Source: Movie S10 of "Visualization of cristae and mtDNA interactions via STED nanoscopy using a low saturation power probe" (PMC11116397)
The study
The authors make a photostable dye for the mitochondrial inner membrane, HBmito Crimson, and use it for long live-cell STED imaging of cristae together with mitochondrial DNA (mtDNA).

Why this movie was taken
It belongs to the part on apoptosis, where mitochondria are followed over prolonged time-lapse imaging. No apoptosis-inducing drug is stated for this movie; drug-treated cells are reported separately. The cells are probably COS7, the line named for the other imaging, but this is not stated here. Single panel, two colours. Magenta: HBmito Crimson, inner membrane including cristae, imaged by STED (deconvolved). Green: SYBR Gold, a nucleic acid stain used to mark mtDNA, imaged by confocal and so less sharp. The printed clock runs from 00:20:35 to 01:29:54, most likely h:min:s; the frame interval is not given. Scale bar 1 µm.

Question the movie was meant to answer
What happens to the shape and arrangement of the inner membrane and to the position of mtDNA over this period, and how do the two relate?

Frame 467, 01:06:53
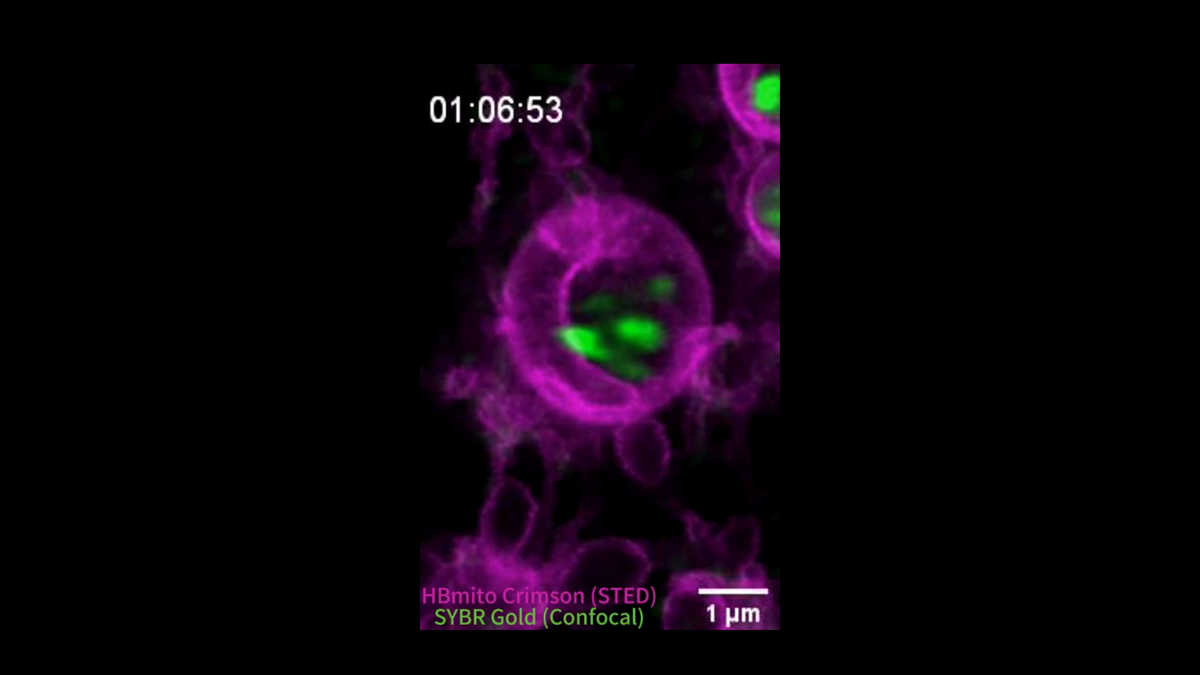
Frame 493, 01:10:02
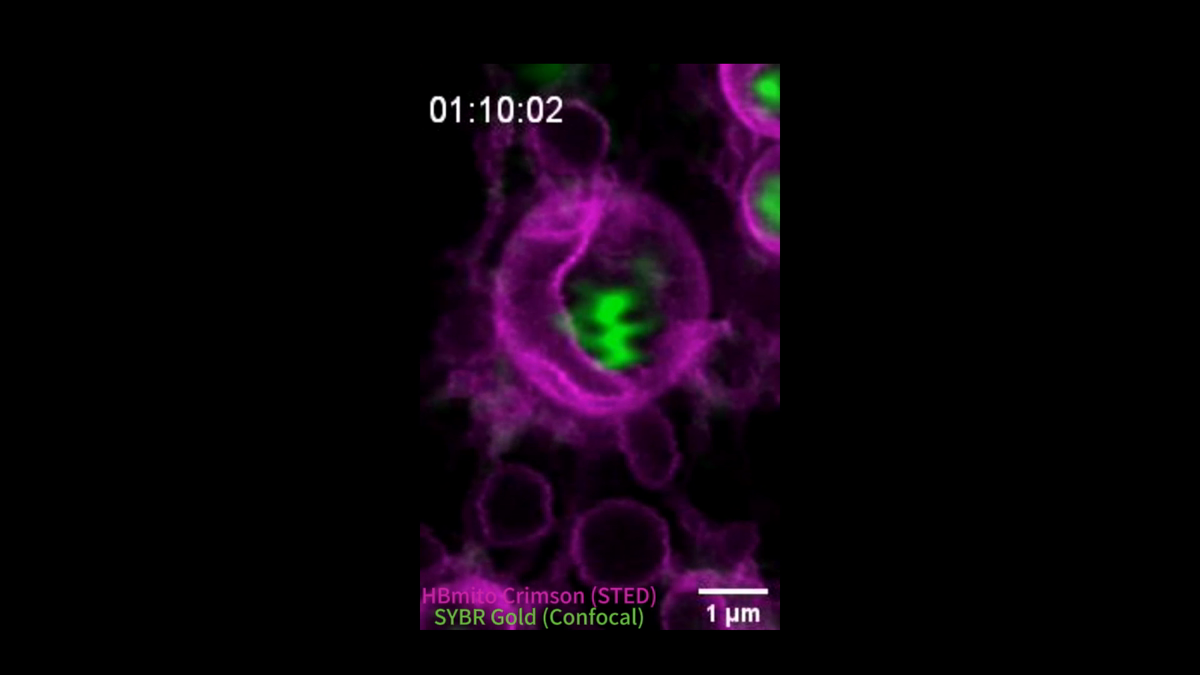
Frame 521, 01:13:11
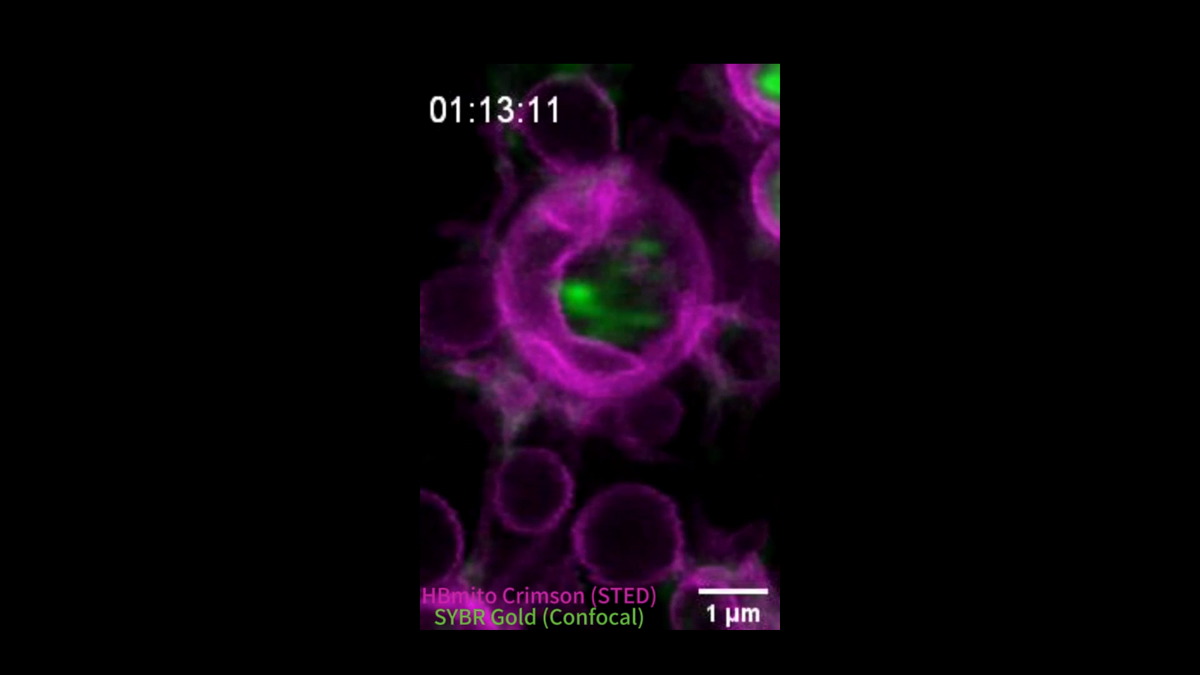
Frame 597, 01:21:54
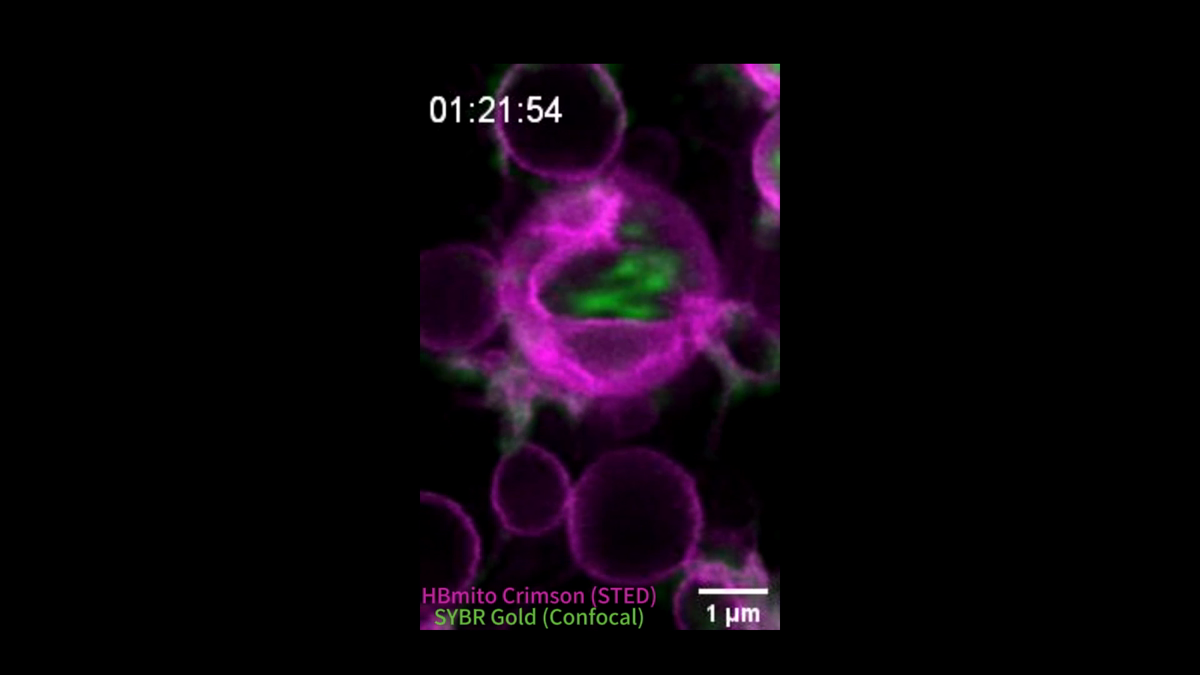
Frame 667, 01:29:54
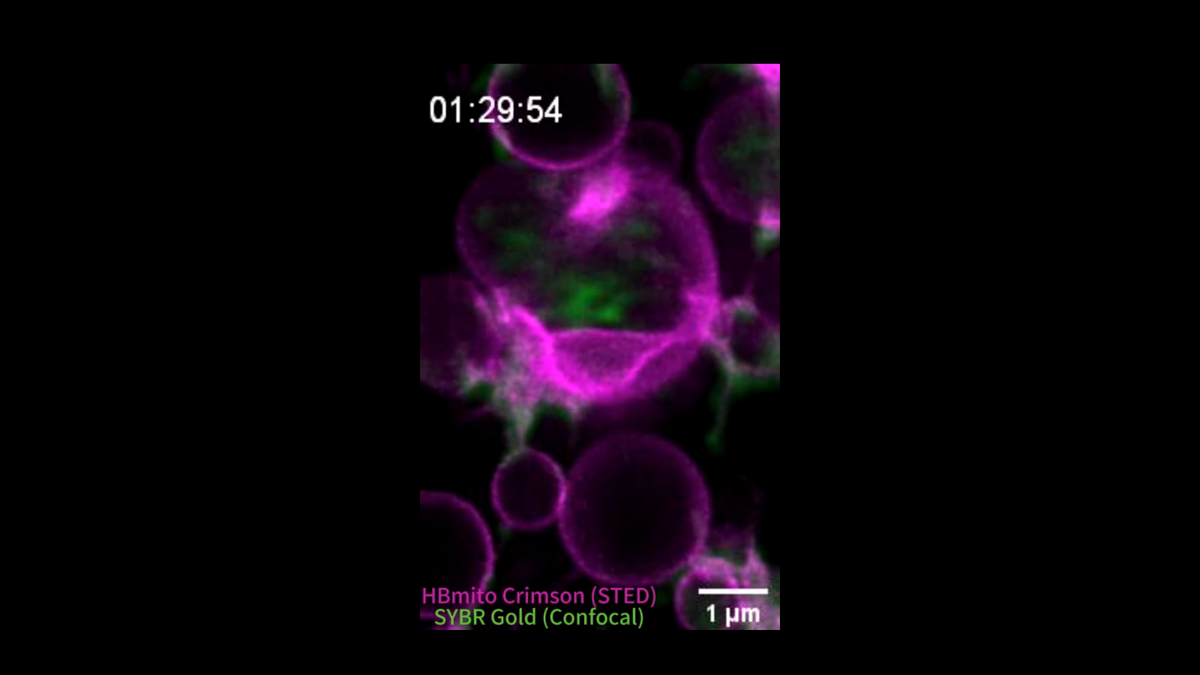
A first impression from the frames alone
SYBR Gold accumulates on extramitochondrial strands before the shell opens. Seen: strands that carry almost only the membrane dye in early frames gain SYBR Gold from about 01:06, strongly by 01:21:54, while the mitochondrial shell and vesicle lumens stay mostly unstained. This precedes the visible break at about 01:29:25, so that break cannot be the original source. Established: SYBR Gold also stains RNA. Inference: candidates are ribosomal RNA collapsed on ER remnants, mtDNA leaked from mitochondria out of plane, or dye redistribution. If it is RNA, SYBR Gold would be a misleading readout of mtDNA leakage in this assay.

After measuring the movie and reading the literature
DNA dye brightens outside mitochondria before rupture
In one movie of a deteriorating cell, a DNA dye built up on material between the organelles about 18 to 26 minutes before the main mitochondrion burst open; what the dye is bound to there was not tested, so the signal alone does not show that this mitochondrion's DNA had leaked.

The tests that would name the cause are missing: no potential dye, no RNase or DNase, no TFAM or anti-DNA stain, and no low-light control. What follows is one field, one mitochondrion and one opening event.

The observation is real. Membranes free of nucleic acid show green at about 0.11-0.13 of red. After subtracting that floor, strand green is zero until about 66 minutes, then climbs to 52 on the left and 27 on the right, while vesicle rims stay at zero. Red on the left falls meanwhile, which excludes bleed-through, and the brightest mitochondrial green falls too, which argues against a plain rescaling. By a more sensitive area measure, 6 of 6 boxes outside the mitochondrion brighten, starting between 62.8 and 71.5 minutes. The shell opens at 01:29:25, so its opening cannot be the first source. Over a quarter of the late green lies where membrane dye is weak, so it fills gaps as well as strands, and the shell itself gains some green.

The mechanism is inferred. SYBR Gold is cationic; an uncoupler lowers its mitochondrial and raises its non-mitochondrial staining, and at the 1:1000 dilution used here it is not mtDNA-selective. I favour dye redistribution to nucleic acid in squeezed cytoplasm, at 55%. Ribosomal RNA is a plausible target, but no pixel separates RNA from DNA.

Several measurements speak against a simple transfer of dye. Onset is spread over nine minutes and begins at lower left, where a small neighbour loses its nucleoid signal at about 62-63.5 minutes. Green falls with distance from the mitochondrion. Mitochondrial green dips but, in the wider box, recovers by 85 minutes, and whole-panel green ends higher than it began. Leakage from neighbours therefore remains a serious rival, at 28%, although the far corner ends with the largest green area and the neighbour may only have left focus.

Two of three other movies, S8 and S9, show a rising diffuse haze, but 0 of 3 show strands; all end too early to test them.

The source paper largely has this. Figure 5d's last panel shows the green strands, and the text attributes background green to dye diffusing out as potential is lost, perhaps marking nuclear DNA or released mtDNA. What remains is the timing, the location and the RNA alternative: a useful caution against reading this signal as mtDNA leakage, not a new phenomenon.

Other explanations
1. mtDNA leaked from neighbouring or out-of-plane mitochondria: 28%. FOR: the one small neighbour at lower left loses its nucleoid signal for good at about 62-63.5 min, just as the nearest box starts to rise at 62.8 min, and other boxes follow later; release after herniation is published. AGAINST: the far corner ends with the largest green area; the neighbour may simply have left focus. Not excluded.
2. Nuclear DNA or chromatin fragments (the authors' other suggestion): 5%. No nucleus in view.
3. HBmito Crimson bleed-through: under 2%. Rims stay at the floor while strand green rises as red falls.
4. Display rescaling or confocal deconvolution: 5%. The brightest mitochondrial green falls from about 220 to 110 while strands rise. But Figure 5d shows far brighter strands at 1:29:54 than the movie, so display settings differ between the two.
5. Autofluorescence or altered dye not bound to nucleic acid: 5%. No single-stain control.

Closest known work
Nearest: PMC11116397 (source, opened): same event, end state shown and explained by dye redistribution. Left as new: onset timing before the opening, location on strands and in gaps, and the untested RNA alternative.
PMC6143240 (opened): SYBR Gold depends on potential; FCCP shifts staining to non-mitochondrial sites; 1:1000 mostly labels nuclei. Differs: HeLa, uncoupler before labelling, no dying-cell time-lapse, no strands.
PMC6120664 (opened, passages): mtDNA release after outer membrane permeabilisation, by DNA/TFAM staining and TFAM imaging; supports rival 1 with more specific labels.
PMC8136779 (opened, passages): SYBR Gold binding to DNA; the passages returned did not address RNA in cells.

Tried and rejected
Rejected: bleed-through (G/R against vesicle rims); plain gain change (mitochondrial peak falls while strands rise); refocus at frame 517 as the cause (rise is gradual on both sides). Not decisive: radial gradient (falls with distance, which fits a local leak, but strands hug the mitochondrion and the mask may include its edge). Strict conservation of green between mitochondrion and strands: not supported. Searches for SYBR Gold on cytoplasmic RNA in dying cells and dye relocation on depolarisation found no closer case. Repeated frames are padding and do not affect the trend.

